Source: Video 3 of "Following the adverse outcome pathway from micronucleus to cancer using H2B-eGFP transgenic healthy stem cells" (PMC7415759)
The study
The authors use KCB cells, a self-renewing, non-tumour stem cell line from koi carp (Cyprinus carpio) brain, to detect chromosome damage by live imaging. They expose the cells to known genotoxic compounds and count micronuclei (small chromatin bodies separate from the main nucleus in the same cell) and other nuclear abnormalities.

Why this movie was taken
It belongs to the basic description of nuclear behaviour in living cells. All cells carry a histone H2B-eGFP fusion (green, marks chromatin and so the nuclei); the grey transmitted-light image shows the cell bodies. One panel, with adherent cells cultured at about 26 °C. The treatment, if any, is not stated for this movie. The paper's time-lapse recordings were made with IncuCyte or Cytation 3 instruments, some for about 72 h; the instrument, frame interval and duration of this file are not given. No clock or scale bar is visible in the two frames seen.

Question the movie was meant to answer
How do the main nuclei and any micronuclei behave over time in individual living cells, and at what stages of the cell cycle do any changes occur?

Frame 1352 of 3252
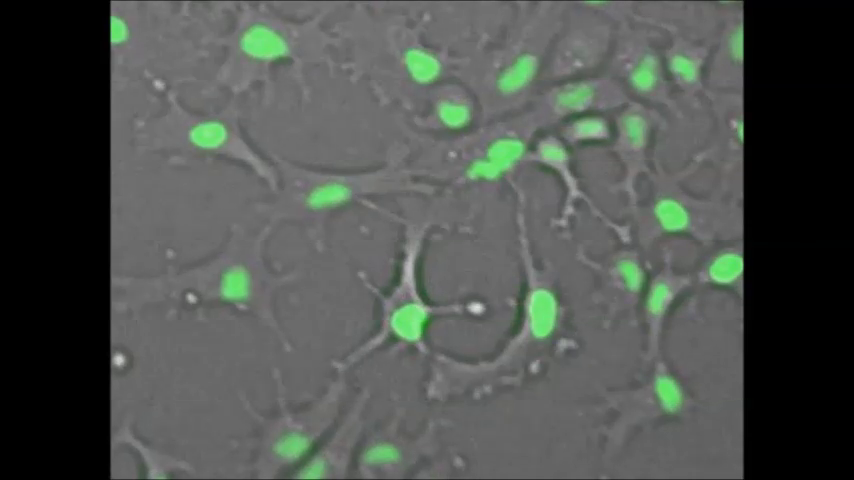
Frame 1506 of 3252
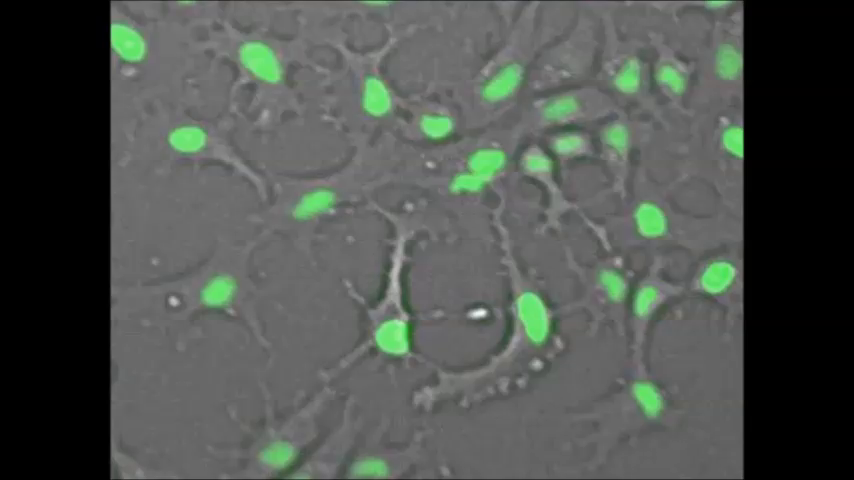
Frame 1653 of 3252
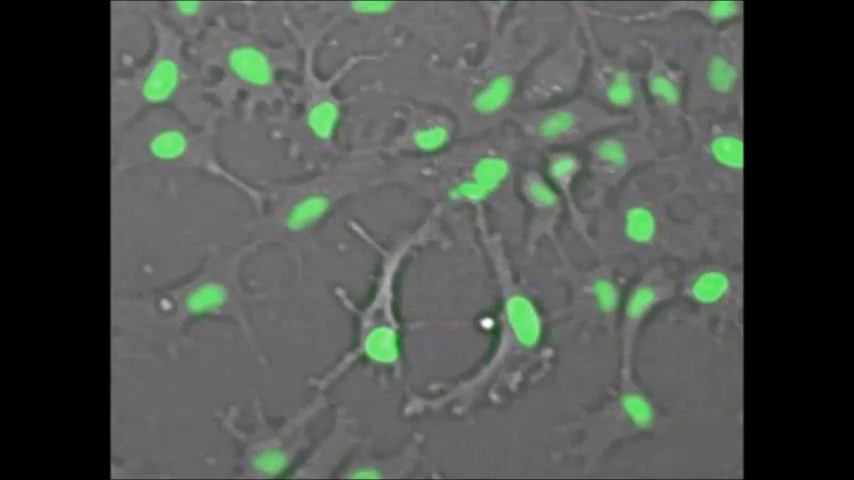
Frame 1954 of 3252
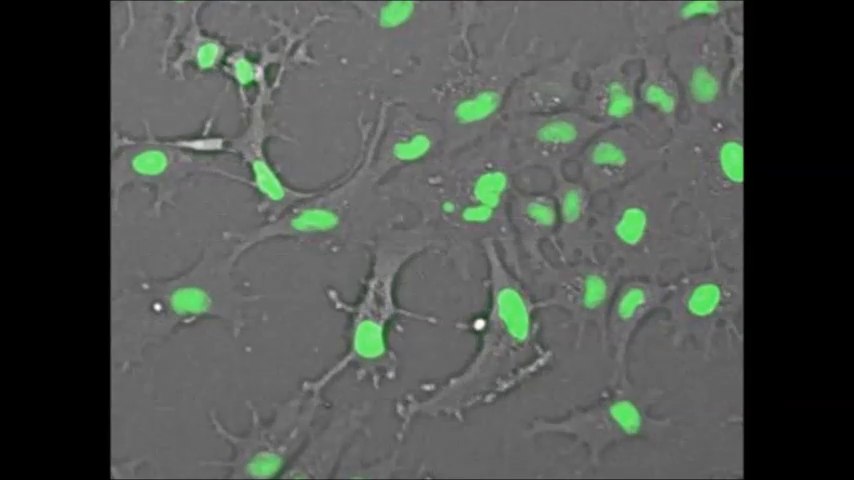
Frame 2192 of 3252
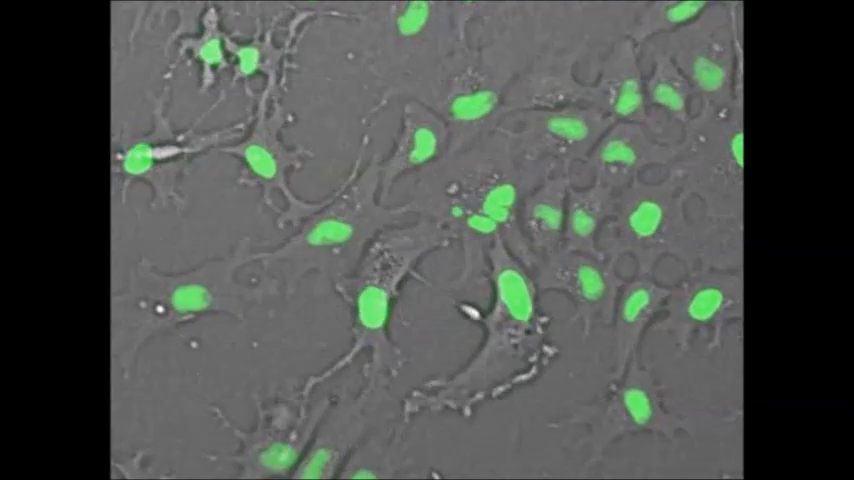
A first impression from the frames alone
A lobed nucleus sheds a micronucleus-like chromatin body with no visible mitosis. Seen: the narrow lobe hangs on by a neck, then is a small round H2B-eGFP body about a third as wide as the main lobe. The chromatin does not condense, align or split beforehand. Known: micronuclei are usually explained by chromosomes left behind in mitosis, but interphase nuclear budding has been reported in other cells. Inference: the whole path from constriction to neck to separate body is captured in one living cell, which bears directly on the cell-cycle stage at which such bodies arise. A thin bridge or a shared border with another cell cannot be excluded.

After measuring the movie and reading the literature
Lobed nucleus seems to pinch off small body
In one living carp brain cell, a knobbly nucleus appears to release a small round chromatin body without dividing during the recording, an event of the kind the source paper already reports for this video.

Three results go against the first reading. First, the gap between the small body and the nucleus is never dark in the stated window or soon after: 0 of 29 images in frames 1830-2268. Second, gap brightness is almost entirely set by distance (Spearman -0.93 over 97 images), and the same bright gap returns when the body comes back to the nucleus at about 2269-2611. The apparent neck therefore cannot prove continuity. Third, the fall in lobe area on release is not specific, because areas as low occur before frame 1200. Tests of membrane, lamina, DNA content, cell-cycle stage and three-dimensional connection cannot be run on this file.

What is seen, in one cell, is still a clear sequence. A knobbly nucleus present from frame 1 has a broad lower tip until about 1600; the tip becomes a knob, narrows, and is a separate round body from about 1831. The body covers about 9% of the nuclear area and stays near the nucleus to the end. From frame 2720 the gap is dark in 35 of 35 images. No mitosis occurs: the nucleus was followed in 217 of 217 images without splitting, whereas the same tracking shows the giant cell's nucleus dropping from about 2,200 to 404 pixels as it divides. At matched distance the gap is brighter before 2268 than after 2612, hinting at a faint tether, but on few images.

I favour interphase budding, at about 65%, as inference. The main rival, at about 25%, is a micronucleus made at an earlier division, hidden against the lobe under capped green, which then moved away. The lobed nucleus predates the movie, so past mitotic error may be the root of either. Neighbouring cell processes lie beside the lobe, but a mechanical cause is untested.

No second case was found in 0 of 3 other movies; all 19 long tracks in MOESM5 were viewed and none is a shed body. One small round object at that movie's edge was not traced. The search is crude.

The source paper already reports this. It states that appearance and reintegration of micronuclei during interphase were recorded in Video 3 and draws the same conclusion. File order and labels in the other movies fit, though no arrow marks the cell. Figures 1-4 and the supplement text read do not count it. Interphase buds that seemed to become micronuclei were filmed earlier in HeLa H2B-GFP cells (PMC2851613), and interphase budding in COLO 320DM cells (PMC3206950). What remains is one fish-cell example with a weakly supported tether and re-contact.

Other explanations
(1) A micronucleus from an earlier mitosis overlapped or lay against the lobe and moved away. About 25%. For: knobbly from frame 1; gap brightness follows distance alone; the body returns to contact and leaves again; capped green would hide overlap. Against: gradual narrowing; no separate outline seen before about 1615; higher gap at matched distance before 2268 than after 2612, though on few images. 
(2) Still joined by a thread. About 5% for the final state, undetermined for 1830-2611. For: 0 of 29 dark gaps in 1830-2268. Against: 35 of 35 dark after 2720; an undetected or out-of-plane thread remains possible. 
(3) Debris or a body in a neighbouring cell. About 4%. Against: stays with the nucleus as it moves. For: cell borders unresolved. 
(4) Apoptotic fragmentation. About 1%. Against: cell flat and nucleus intact to the end. 
Neighbouring cell processes lie beside the lobe at 1579-1747; a mechanical role was not tested. Defocus as the sole cause of the re-contact signal is weakened: the green edge measure is 14.3 at 2269-2611 against 15.0 before and after.

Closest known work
PMC7415759 (source; passages read): same movie, same claim; lacks the step-by-step description and any gap measurement. 
PMC2851613 (passages read), nearest independent: HeLa H2B-GFP time-lapse; 147 of 344 buds arose from the interphase nucleus, and buds that 'appeared to be converted to micronuclei' were rare (their Fig 3F). Same marker and sequence; differs in human tumour cells and hydroxyurea. 
PMC3206950 (passages read): interphase micronuclei by budding on a chromatin stalk, coupled to blebbing. Differs: human COLO 320DM tumour cells, within minutes of fresh serum, lamin B1-negative; no bleb was seen here. 
PMC7502055 and PMC11394378: abstracts only. 
Left as new: one fish-cell example with a slow release and re-contact.

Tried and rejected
Mitosis at or before release: none in 217 of 217 images. Splice: distinct images are regularly spaced and the change spans many. Lobe area loss as proof of budding: rejected, same areas occur before frame 1200. Neck as proof of continuity: rejected, distance explains it. Complete separation by 1954: not supported. Body fading as DNA loss: not used, green capped. Half-maximum areas near 1,500-1,700 px are body and nucleus merged. MOESM5 tracks: 0 of 19 shed bodies.

